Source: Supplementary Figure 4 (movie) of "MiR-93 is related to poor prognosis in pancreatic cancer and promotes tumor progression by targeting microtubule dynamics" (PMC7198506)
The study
The authors remove miR-93 with CRISPR/Cas9 from human pancreatic cancer cell lines (PANC-1 and MIA PaCa-2), overexpress it in a non-tumour pancreatic duct line, and test what it does to cell behaviour, the cell cycle, tumour growth in mice and protein levels.

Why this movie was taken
It is the knockout half of a pair of live recordings; the companion, Supplementary Figure 3, shows PANC-1 control cells. Here the cells are cultured PANC-1 cells with miR-93 knocked out (PANC-1 KO-miR-93); which of the two knockout clones is not stated in the text available. There is one greyscale panel that looks like transmitted light, with no fluorescent marker, label, clock or scale bar visible in the frames seen. The text gives 15 h of recording; the file has 309 frames, so about 3 min per frame if it covers the whole period. Pixel size is not given.

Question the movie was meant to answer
How do PANC-1 cells without miR-93 behave over many hours in culture, and do they divide, and how often, compared with control cells?

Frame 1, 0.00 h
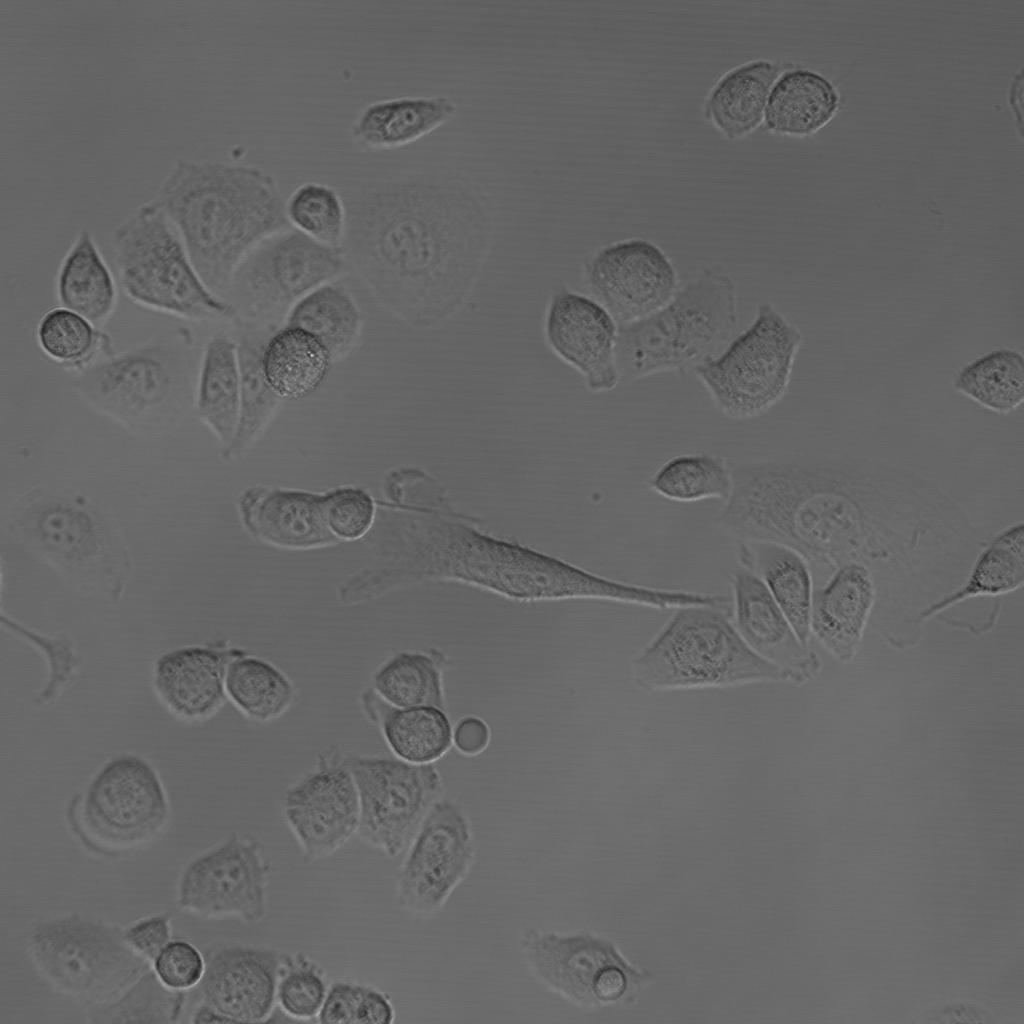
These are PANC-1 cells, a human pancreatic ductal carcinoma line, growing sparsely on a culture surface with miR-93 deleted. MicroRNAs such as miR-93 lower the translation and stability of many target mRNAs; in other work, miR-93 and its relatives restrain cell-cycle inhibitors such as p21, so losing it could slow entry into division. An attached cell normally spreads by actin-driven protrusion and integrin adhesion, then rounds up for mitosis as it loosens its adhesions and stiffens its cortex. It splits in two, and the daughters respread. Rounding and cleavage are therefore the readouts here, without any label.

The population is strikingly mixed at the start. Some cells are very thin and broad, with large nuclei and distinct nucleoli, which places them in interphase; others are compact, and one is stretched into a long, polarised spindle with a broad front and narrow tail. Most sit in small loose islands or pairs, some perhaps recent sisters. Several are round. One, at the edge of the upper-left island, contains a bar-like band that could be a metaphase plate, making it the best candidate for division. A coarsely granular sphere on the same island may instead be dying. A single frame cannot separate mitosis, poor attachment and death, nor show any effect of the knockout.

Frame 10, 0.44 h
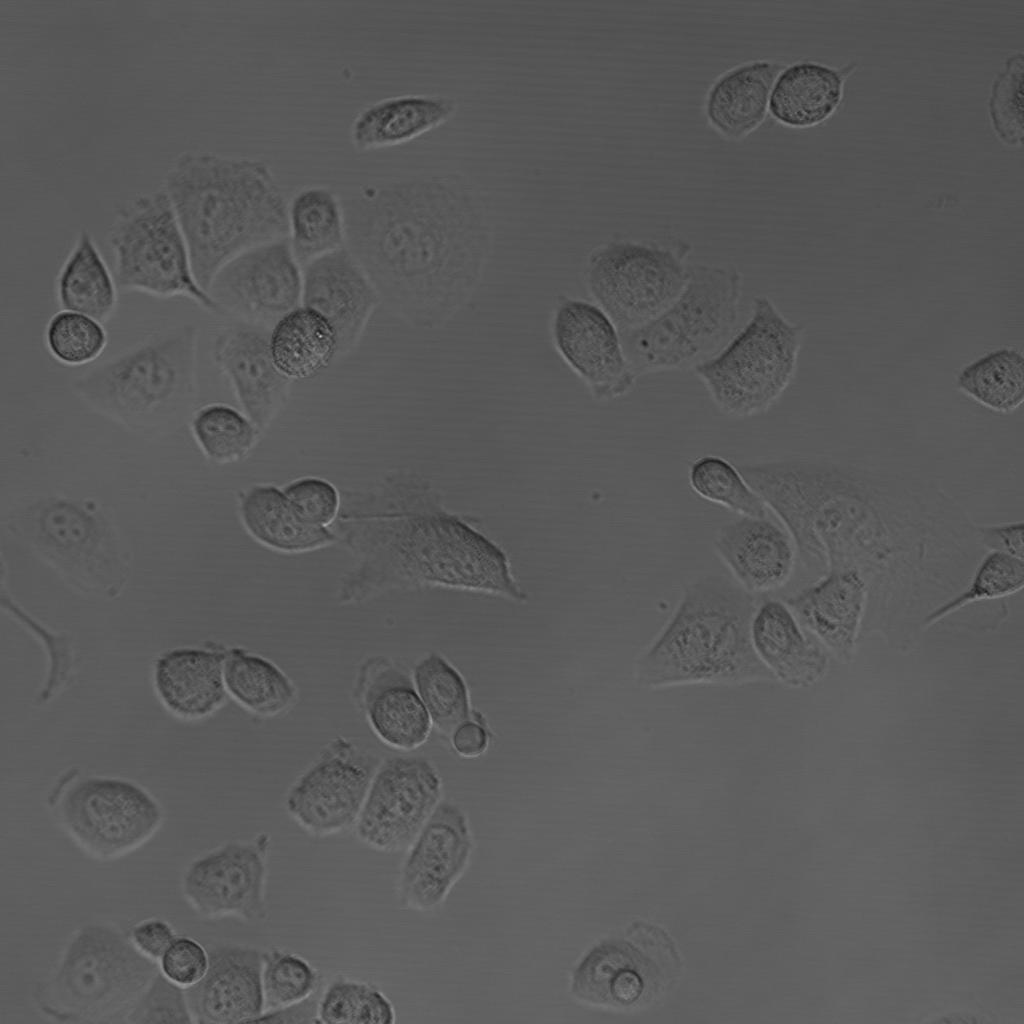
The dominant event is a motile cell releasing its rear. The long spindle cell loses its tail mostly within the first 0.15 h, then the shortening slows and is essentially finished by 0.29 h. Its broad front stays roughly in place, so the cell becomes a compact wedge rather than advancing its leading edge. Fast-then-slow shortening fits failure of the rear adhesions, followed by elastic recoil and myosin II contraction, though neither is labelled. A thin strand still links it toward the neighbouring pair, perhaps a retraction fibre.

A narrow cell in the upper-left island also pulls in abruptly between 0.19 and 0.29 h. It keeps what look like nucleoli, arguing for contraction rather than mitotic rounding. Cells beside the very broad cell likewise compact and rearrange.

No cleavage is seen. The suspected metaphase cell stays round without dividing, leaving its identity open, and the granular sphere persists without fragmenting. These knockout cells clearly remain contractile and motile.

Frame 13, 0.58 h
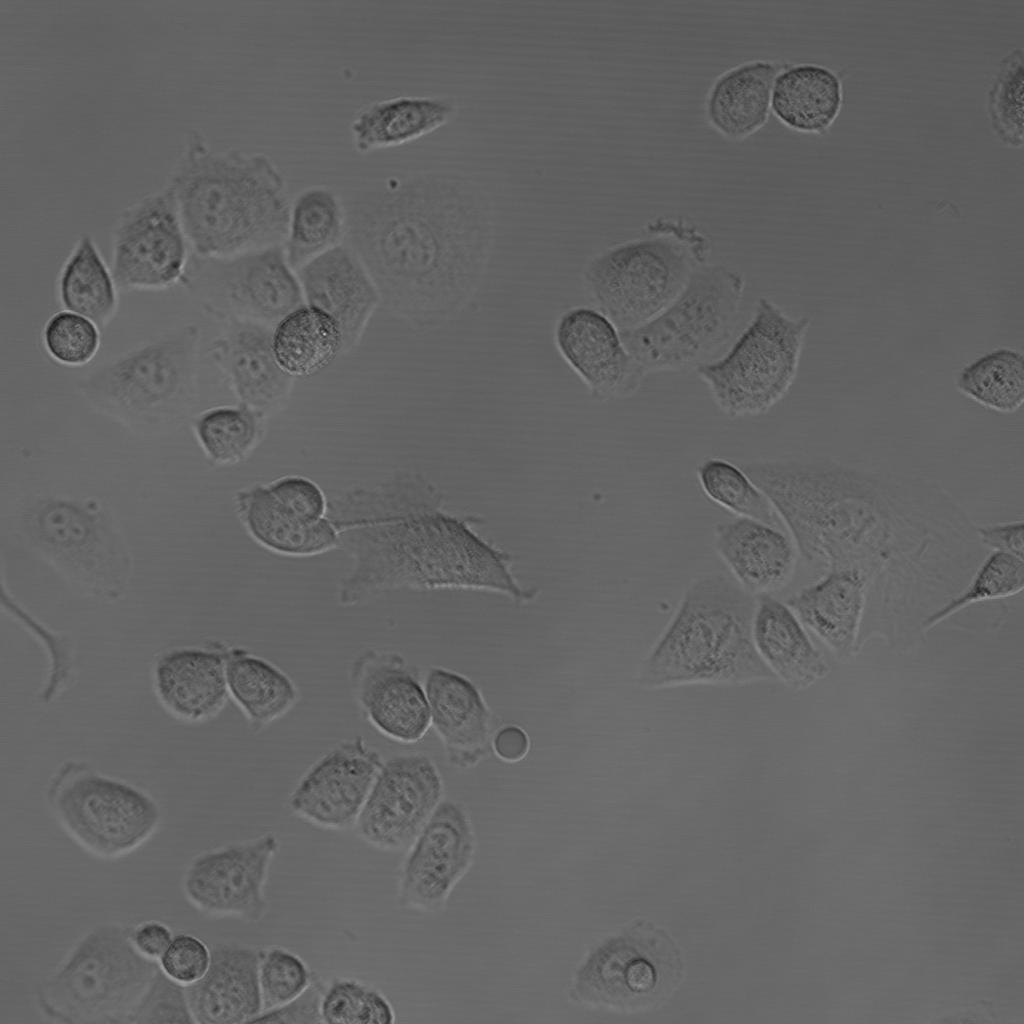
The cells are rapidly swapping protrusion for contraction at their edges. Beside the central-lower pair, the narrow cell throws out a thin, ruffle-edged sheet within one frame (by 0.49 h), then draws most of it in while its body broadens. Actin polymerisation probably drives this lamellipodium, with poor adhesion letting its rim fold back. The small smooth sphere at its tip shifts from one side of the sheet to the other and separates by 0.58 h. It shows no nucleus and no cleavage preceded its release, so it is more likely a shed bleb, cell remnant or loosely attached body than a daughter.

In the upper-left island, a cell loses its long tail, mostly by 0.54 h, and the broad neighbour's pointed lower edge also withdraws. An adjoining cell's thin margin now occupies part of the gap, suggesting local exchange of adhesions. The strand from the former spindle cell persists.

No cell divides; the suspected metaphase cell remains round and undivided.

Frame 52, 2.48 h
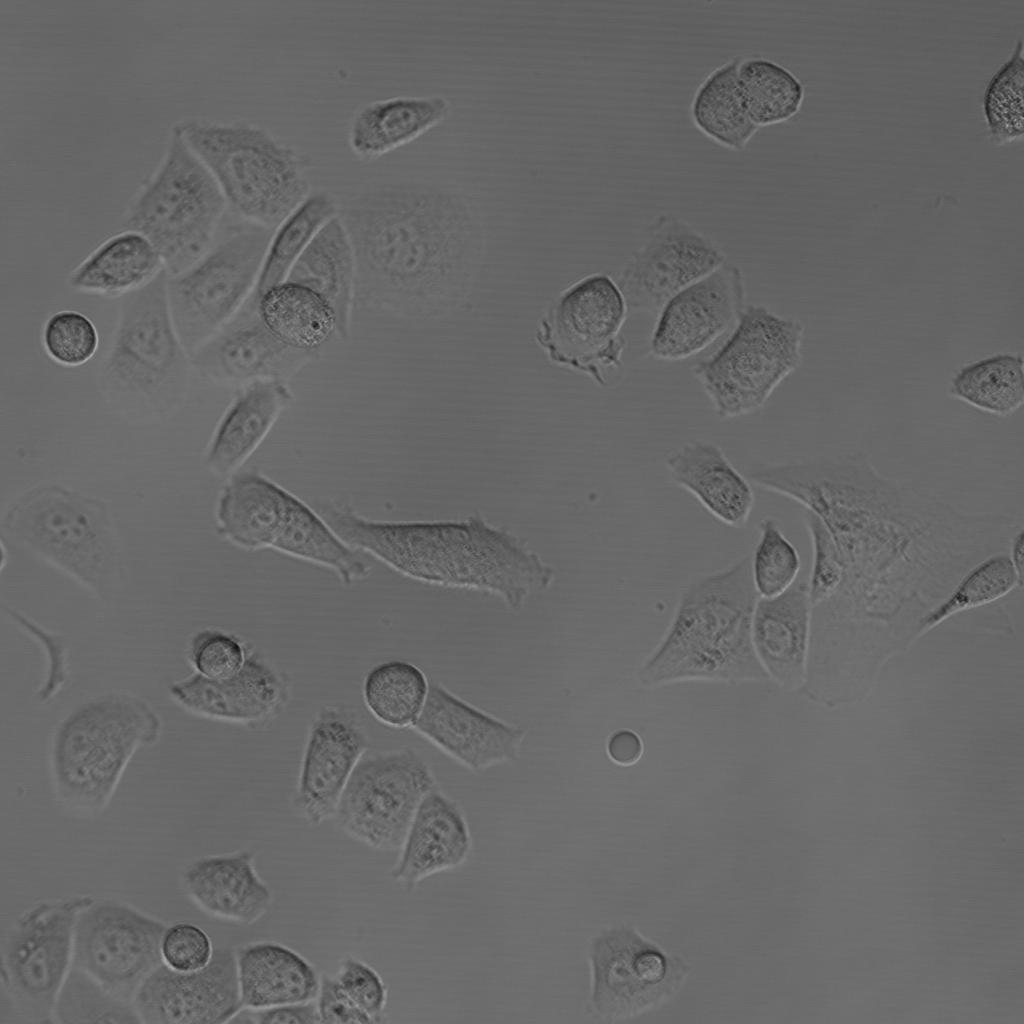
The cells are repolarising and changing neighbours while still showing no division. The former spindle cell withdraws its wide lamella by 1.22 h, extends a narrow process on the side away from the adjacent pair, and broadens that process into a fan by about 1.85 h. Its old edge then tapers into a tail, probably because actin growth at the new front is matched by myosin-driven rear retraction. In the upper-right group, the ruffling cell shifts its active edge from its outer top to the opposite flank and moves that way, while the neighbour below passes into the group; the two have exchanged places by 2.48 h.

In the central-lower pair, one cell loses its lamella and rounds over roughly an hour as its partner flattens. This is a new mitotic candidate, but no metaphase plate shows and lost adhesion remains possible. The original candidate does not simply sit round: it pushes out a ruffle between about 1.3 and 1.5 h, withdraws it and rounds up again without cleaving. Such a protrusion is unusual in metaphase, so failed spreading on weak adhesions fits better than mitosis. The shed sphere's initial drift, without any spreading, supports a loose body.

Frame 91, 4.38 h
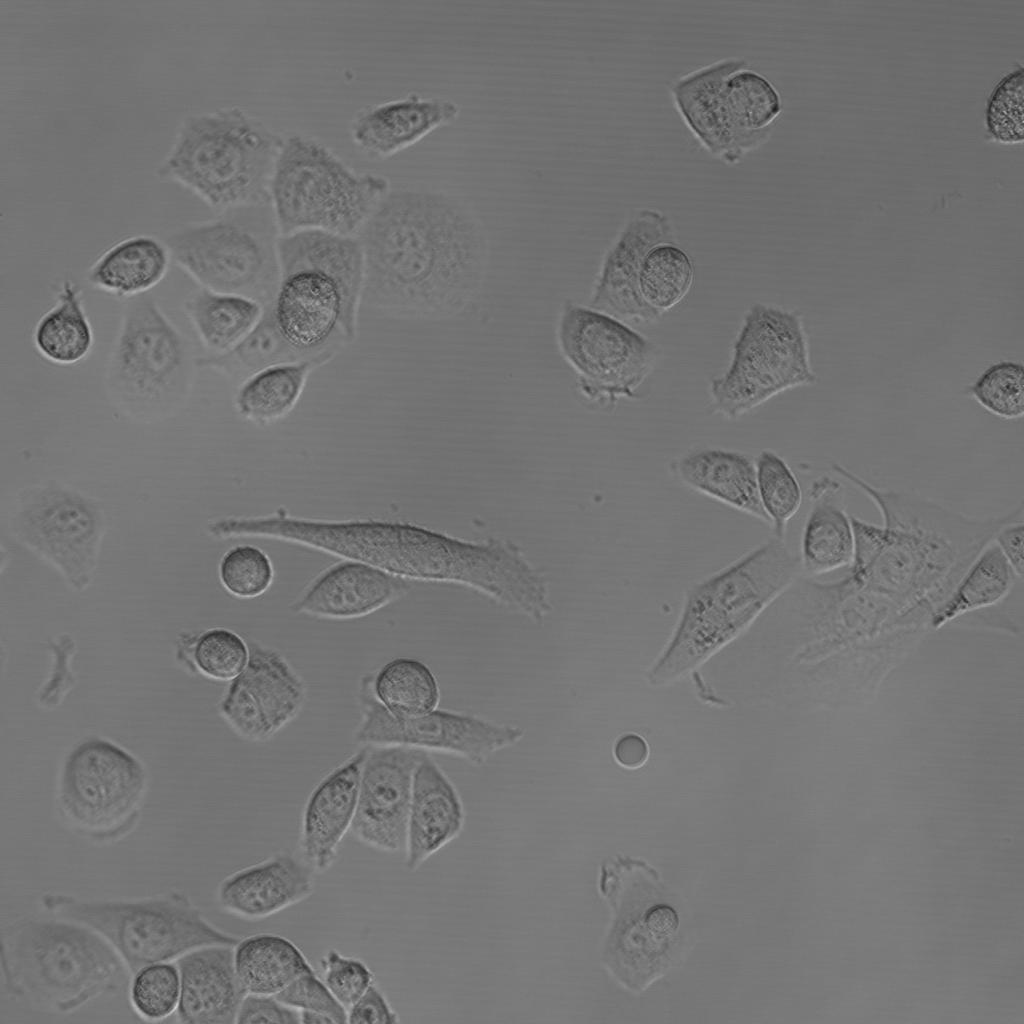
The main event is a pair of cells pulling apart. The pair beside the former spindle cell stretches with ruffled margins at both ends by 2.82 h, and by 3.12 h it is two widely separated round cells. Nucleolus-like spots and an elongated shape just beforehand argue against mitosis. Opposing traction probably broke a contact between existing cells, perhaps sisters, and both then recoiled. One respreads into a spindle by 4.09 h; the other stays round and briefly blebs. The former spindle cell pushes a thin lamella through the gap, then narrows it into a long tail, so it is again bipolar.

In the upper-left island, the narrow cell lets go of its upper end between 3.26 and 3.36 h, shortens against the granular sphere, then draws away from it toward the middle of the island by 4.33 h. The sphere remains intact.

The original metaphase candidate now extends a pointed process, which again favours weak adhesion over mitosis. The central-lower candidate stays round without cleaving, so no clear division has yet been seen.

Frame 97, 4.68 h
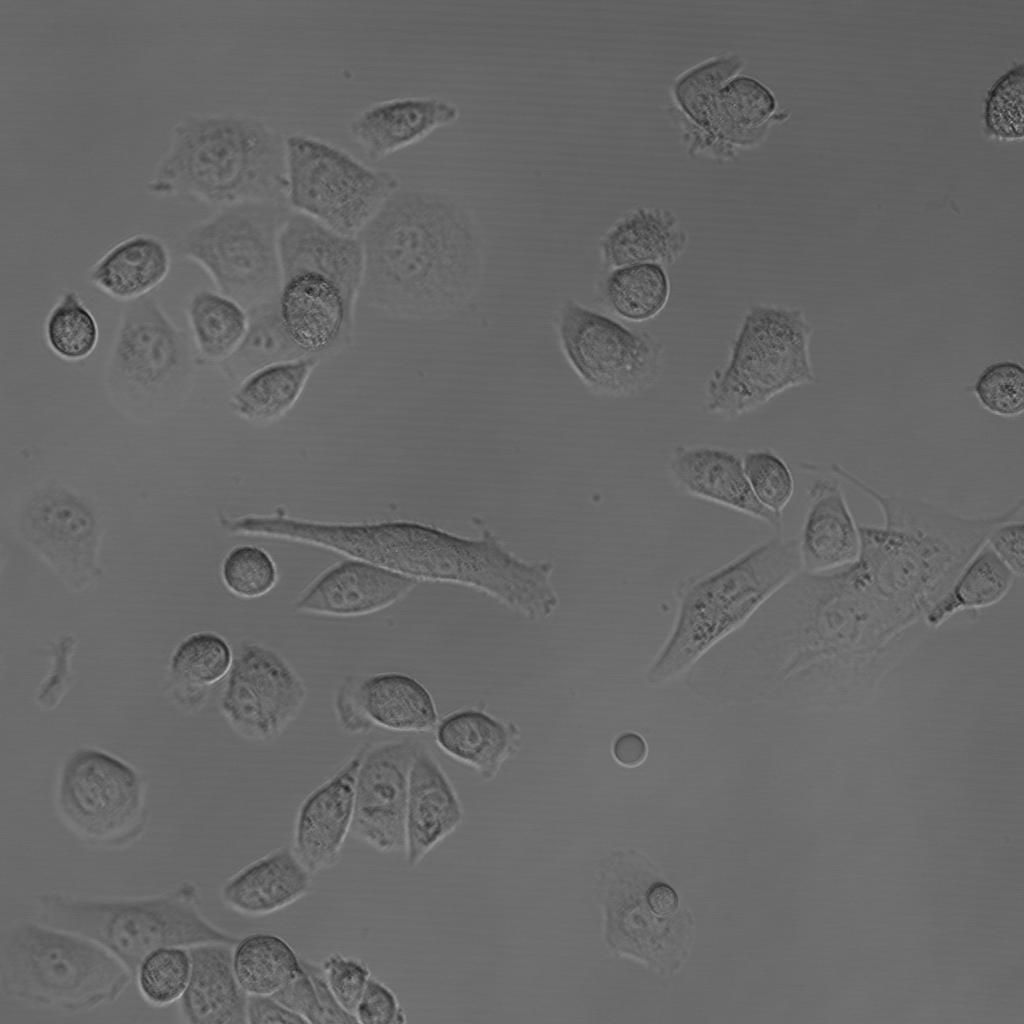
Several cells are losing adhesion at one end and recoiling while new protrusions form elsewhere. In the central-lower pair, the flattened partner frees the end beneath its round neighbour, mostly between 4.48 and 4.58 h, and contracts into a wedge. The round cell then becomes oval and pushes out a thin lamella on its far side. It respreads as one cell without cleavage, so its earlier rounding was probably reduced adhesion rather than mitosis.

The upper-right group does much the same: an elongated cell holds its length until 4.53 h, then snaps into a ruffled mass by 4.58 h, while the round cell beside it moves into the vacated space. Such abrupt release suggests stored tension, probably from myosin II, outlasting the adhesions until they fail.

Left of the central-lower pair, another round cell swings its ruffling edge from its outer side to below and draws slightly away from its flat neighbour. No division is visible.

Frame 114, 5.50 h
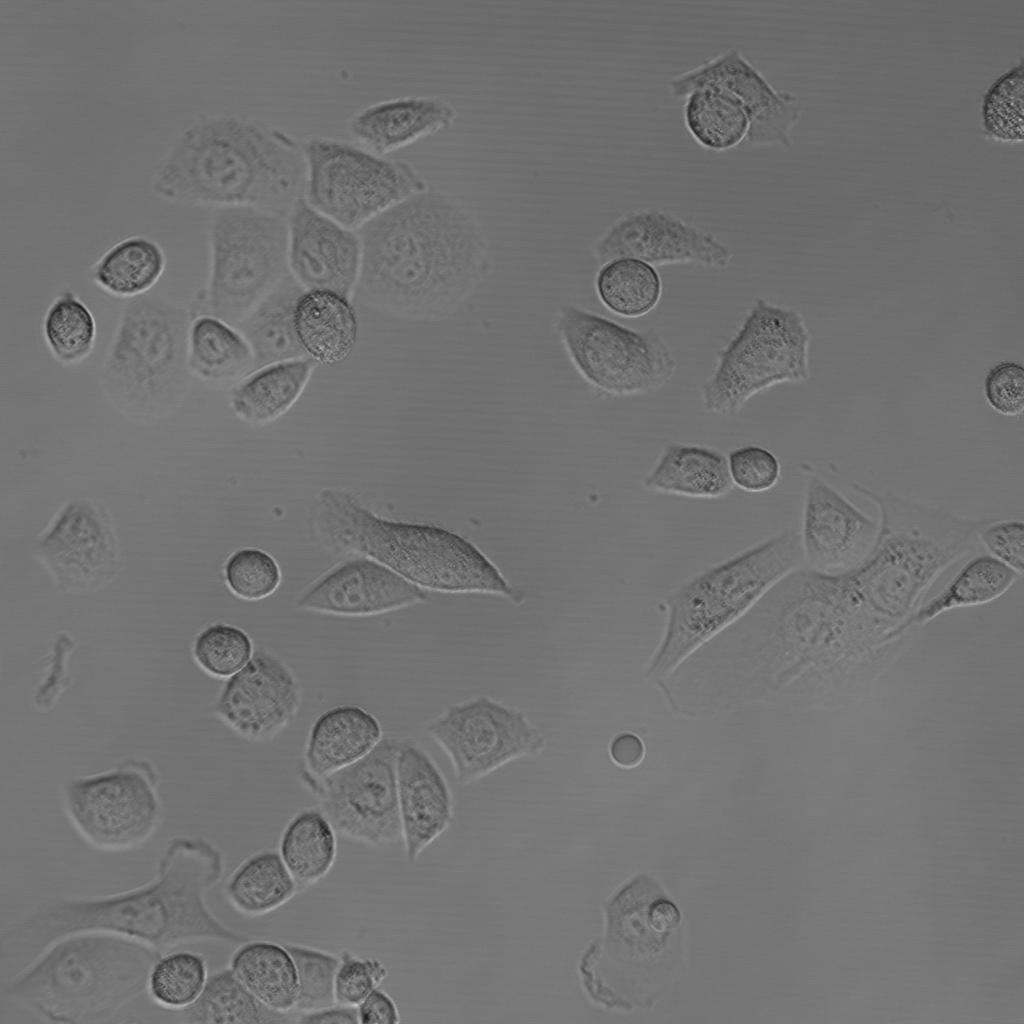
The spindle cell is reversing its direction of polarity. Its long tail lets go mostly between 4.82 and 4.97 h; by 5.21 h that same end is spreading into a thin fan, while the former broad front narrows to a point by 5.50 h. Freed from tension, the old rear probably becomes permissive for Rac-driven actin growth as myosin II contractility shifts to the opposite end.

In the central-lower pair, the two cells pull apart, drawing their contact into a thin tether that is gone by 5.06 h. One then flattens with a clear nucleus, while the other moves onto the cluster below. No mitosis preceded this, so it is probably a broken contact rather than late cytokinesis. A cluster member also detaches by 5.21 h and rounds up against its other neighbour.

The flat lower-left cell pushes out a broad lamella, mostly after 5.36 h. The granular sphere shifts to its island's edge, still intact. No cell divides, though this does not show that miR-93 loss is the reason.

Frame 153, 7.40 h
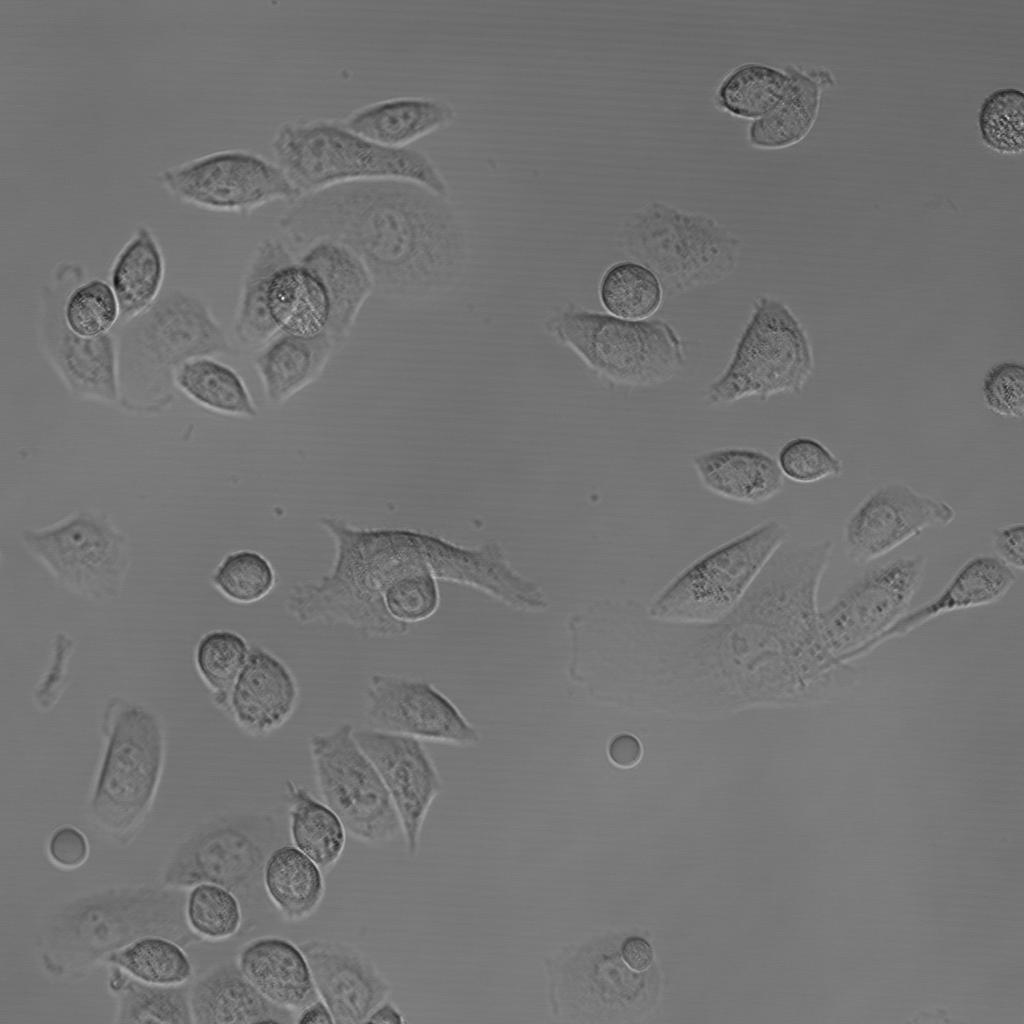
The cells keep converting stretched shapes into compact ones, and the upper-left island is loosening as a result. Its flat outer cell holds on until about 6.14 h, then draws in and frees itself from the cells below by 7.11 h, becoming a spindle that still meets a neighbour by 7.40 h. The granular sphere remains intact over flattened cells, so it shows no progressive fragmentation.

The lower-left lamella did not last: that cell's long rear holds through 6.04 h, lets go and is almost wholly drawn in by 6.28 h, and the cell then flattens nearer the adjoining cells. The cell that left the central-lower pair keeps its tail through 7.01 h and loses it within one frame, by 7.06 h, so the last adhesions probably fail together. In contrast, the very broad cell at right advances a thin, persistent sheet mostly from 5.84 to 6.77 h, probably by sustained actin growth on firmer adhesions.

The spindle cell spreads at both ends again, while its flat neighbour rounds up between 7.26 and 7.40 h. A nucleus with a nucleolus-like spot is still visible in the rounded cell, so contraction and lost adhesion fit better than mitosis. No cell cleaves.

